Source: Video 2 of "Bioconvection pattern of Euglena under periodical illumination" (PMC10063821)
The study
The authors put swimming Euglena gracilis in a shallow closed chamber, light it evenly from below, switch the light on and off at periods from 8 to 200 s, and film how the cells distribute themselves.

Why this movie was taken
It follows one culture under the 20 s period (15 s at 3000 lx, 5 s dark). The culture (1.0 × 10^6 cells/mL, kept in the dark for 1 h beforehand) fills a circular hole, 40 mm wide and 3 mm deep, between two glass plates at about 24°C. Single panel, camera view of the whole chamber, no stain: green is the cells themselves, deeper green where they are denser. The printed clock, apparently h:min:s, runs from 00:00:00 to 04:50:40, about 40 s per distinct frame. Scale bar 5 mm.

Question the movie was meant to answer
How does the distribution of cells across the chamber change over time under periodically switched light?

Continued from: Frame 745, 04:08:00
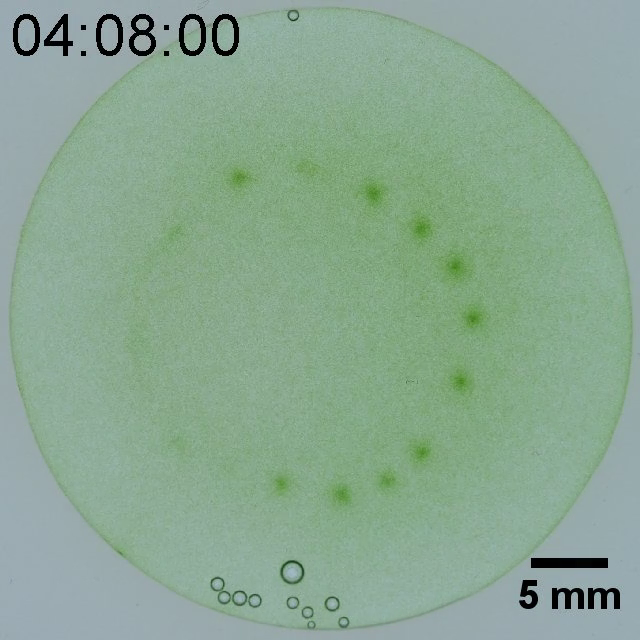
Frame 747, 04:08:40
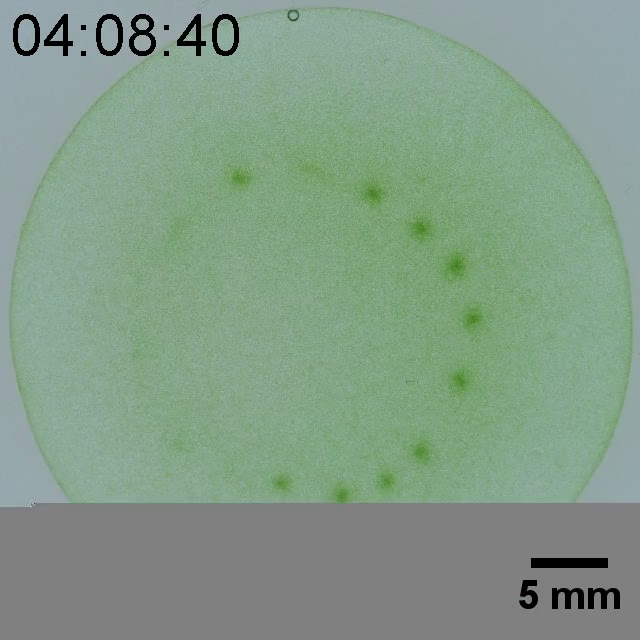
The Euglena did not visibly reorganise over these 40 s, about two light cycles if the period is 20 s. All ten plumes are still present and within about 0.15 mm of their earlier places, although a free cell could swim some 4 mm in that time, so recapture still roughly balances leakage. A recording or decoding fault hides the lowest part of the chamber and clips one plume, so that plume's full size cannot be judged.

The faint condensation in the wide gap at the chain's newest end has smeared into a loose streak. The slight extra gathering I noted there was therefore probably a fluctuation, and cells have not yet started the self-reinforcing sinking that would make a plume. The weaker condensation farther along the hazy arc is also diffuse. At the opposite end, the failed plume remains a bare trace, neither regathering cells nor fully dispersed.

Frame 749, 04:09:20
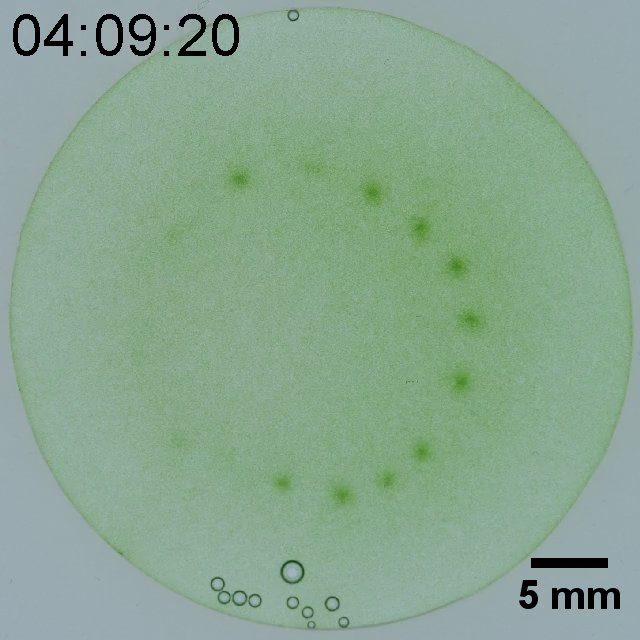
The Euglena did not visibly reorganise over these 40 s, about two light cycles if the period is 20 s. With the whole chamber visible again, all ten plumes are present within about 0.2 mm of their earlier places. The plume clipped by the image fault is intact and about as dense as its neighbours, so the fault hid no loss of cells, and recapture still roughly balances leakage.

In the wide gap at the chain's newest end, the loose streak of cells has drawn back into a small, pale patch without a dense core. Cells there seem to gather and spread repeatedly within tens of seconds, probably because sinking starts too weakly to hold them; this is fluctuation near the threshold, not established growth. The weaker condensation farther along the hazy arc stays diffuse. At the opposite end, the failed plume's trace looks marginally clearer, but too slightly to show that cells are regathering.

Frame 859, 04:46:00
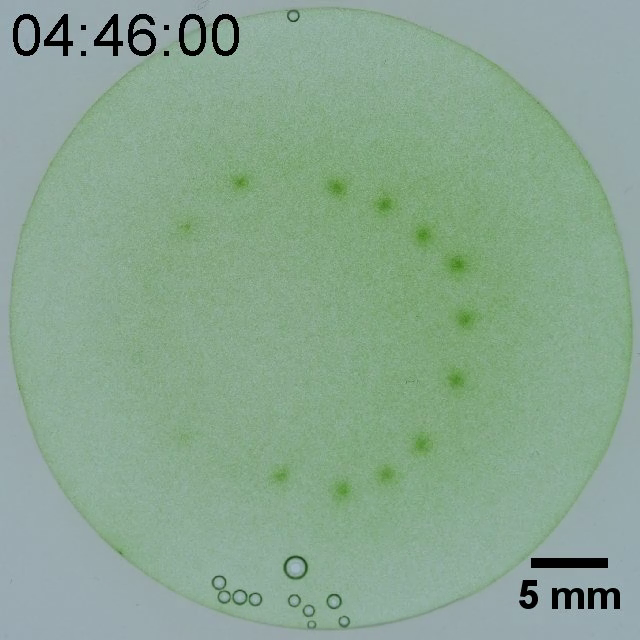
The Euglena have built an eleventh plume in the wide gap at the chain's newest end. The patch I read as fluctuation became compact within six minutes, with no visible split from its neighbours, so the wavering was probably the unstable start of self-reinforcing sinking.

The new plume moved about 0.8 mm toward the older chain as it formed, then another 1.3 mm over 30 minutes. The plume ahead retreated about 1.1 mm and the next only 0.4 mm, leaving neighbours roughly 3 mm apart and unmerged. This decreasing response along the chain fits local adjustment of circulation cells better than a shared rotational flow. Most other plumes shifted inward by only about 0.2 to 0.5 mm.

Farther round the hazy arc, the other condensation tightened into a small plume by 04:28, paled, regathered and paled again, so recapture there is probably barely sufficient. The failed plume remains only a trace.

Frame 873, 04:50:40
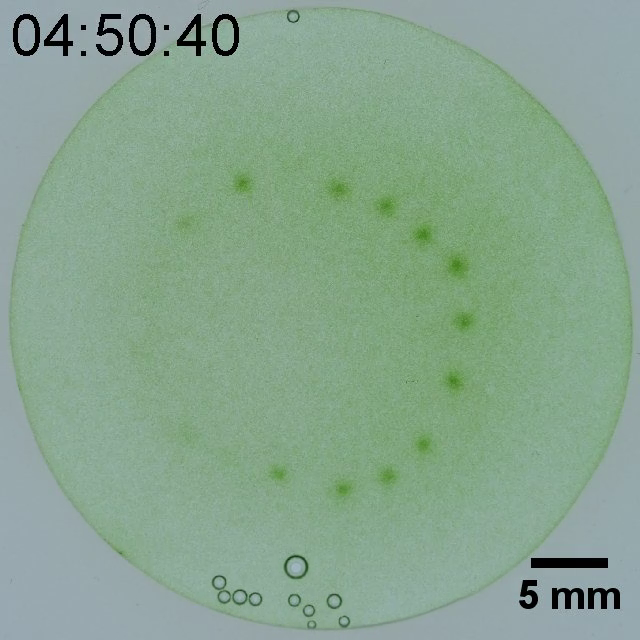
The Euglena end the recording with the arc still self-sustaining. All eleven compact plumes persist through 280 s, about fourteen light cycles if the period is 20 s, each staying within about 0.2 mm of its earlier place. The newest plume keeps about 3.3 mm from the one ahead, so its approach has not become a merger; any continuing creep is no larger than frame-to-frame variation.

The weak plume farther round the hazy arc loses its small core within two minutes and stays broad and pale. Cells there probably leak about as fast as they gather, though it has recovered before, so this need not be its end. The failed plume's trace is also diffuse.

Over nearly five hours, cells went from many small clusters to a central colony, then to an arc that gained and lost plumes locally. Repeated dark phases evidently allow plumes to persist and relocate, but without a constant-light comparison this movie cannot show that they cause the reorganisation.

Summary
Euglena probably respond to strong light from below by swimming upward. Crowded, denser-than-water cells then sink in plumes, and circulation returns cells to them; this top view shows horizontal clusters but not the vertical loop. Cells began nearly evenly dispersed (00:00:00), formed over a hundred clusters within five minutes, and coarsened to about 45 by 00:27. From about 00:30 this near-steady pattern broke up. Clusters drew inward and merged or faded while many cells dispersed, leaving nine plumes near the centre by 00:46. That colony persisted past 01:18, then slowly spread while dispersed cells gathered around it. From about 01:40 new plumes condensed from this haze, and by 02:32 a chain on a surrounding arc had largely replaced the colony, whose plumes vanished in sequence toward the new chain. By 03:00 only eight arc plumes remained. They crept slowly, mostly in one rotational direction, one failed around 04:00, and four new ones formed by 04:46. Eleven compact plumes and one weak one remained at 04:50:40. Plumes probably last while recaptured cells balance leakage.

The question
The cells go from nearly uniform (00:00:00) to many clusters, then a central colony (01:15:20), then a partial ring about 10 mm from the chamber centre that gains and loses plumes (04:02:40, 04:50:40). The movie answers clearly how the horizontal distribution changed in this culture. It only partly answers how switching affects it: there is no constant-light comparison, the 20 s period is likely but not certain, and frames about 40 s apart would probably hide pulsing within each light cycle. The study's other movie, with roughly 50 s of dark in every 200 s, helps: clusters there blur during the dark and regather in the light, almost vanishing in early cycles but only fading in later ones. Plumes there therefore need light to keep gathering cells, and 5 s of dark is probably too short to disperse them. Cells concentrate in the central region there too, so that is not special to the shorter period. Depth is unresolved. The incomplete frame at 03:01:20 supports no whole-chamber conclusion, but complete frames soon afterward show the arc intact.

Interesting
1. New plumes grew at faint condensations without visible splitting, one after more than half an hour of weakness, while shrinking plumes could vanish within minutes. This could mean a minimum size for self-sustaining recapture. Fairly sure of the pattern, unsure of the cause. Test: seed plumes of graded size with light masks, and track cells from the side.

2. Late plumes kept to one ring, mostly on one side of the chamber. Cells might be following shallow light or temperature gradients, slow flow, or the history of earlier plumes. Sure of the asymmetry, unsure of the cause. Test: map light, temperature and flow, rotate the chamber relative to the lamp, and repeat with fresh cultures.

3. The plateau ended suddenly near 00:30. Cells may have adapted their light response or upward swimming. The lit background shows no step then, which argues against a brightness change, but the dark phases are never seen and could have changed. Low confidence. Test: log the light, compare constant light, and measure single-cell swimming before and after 30 minutes.

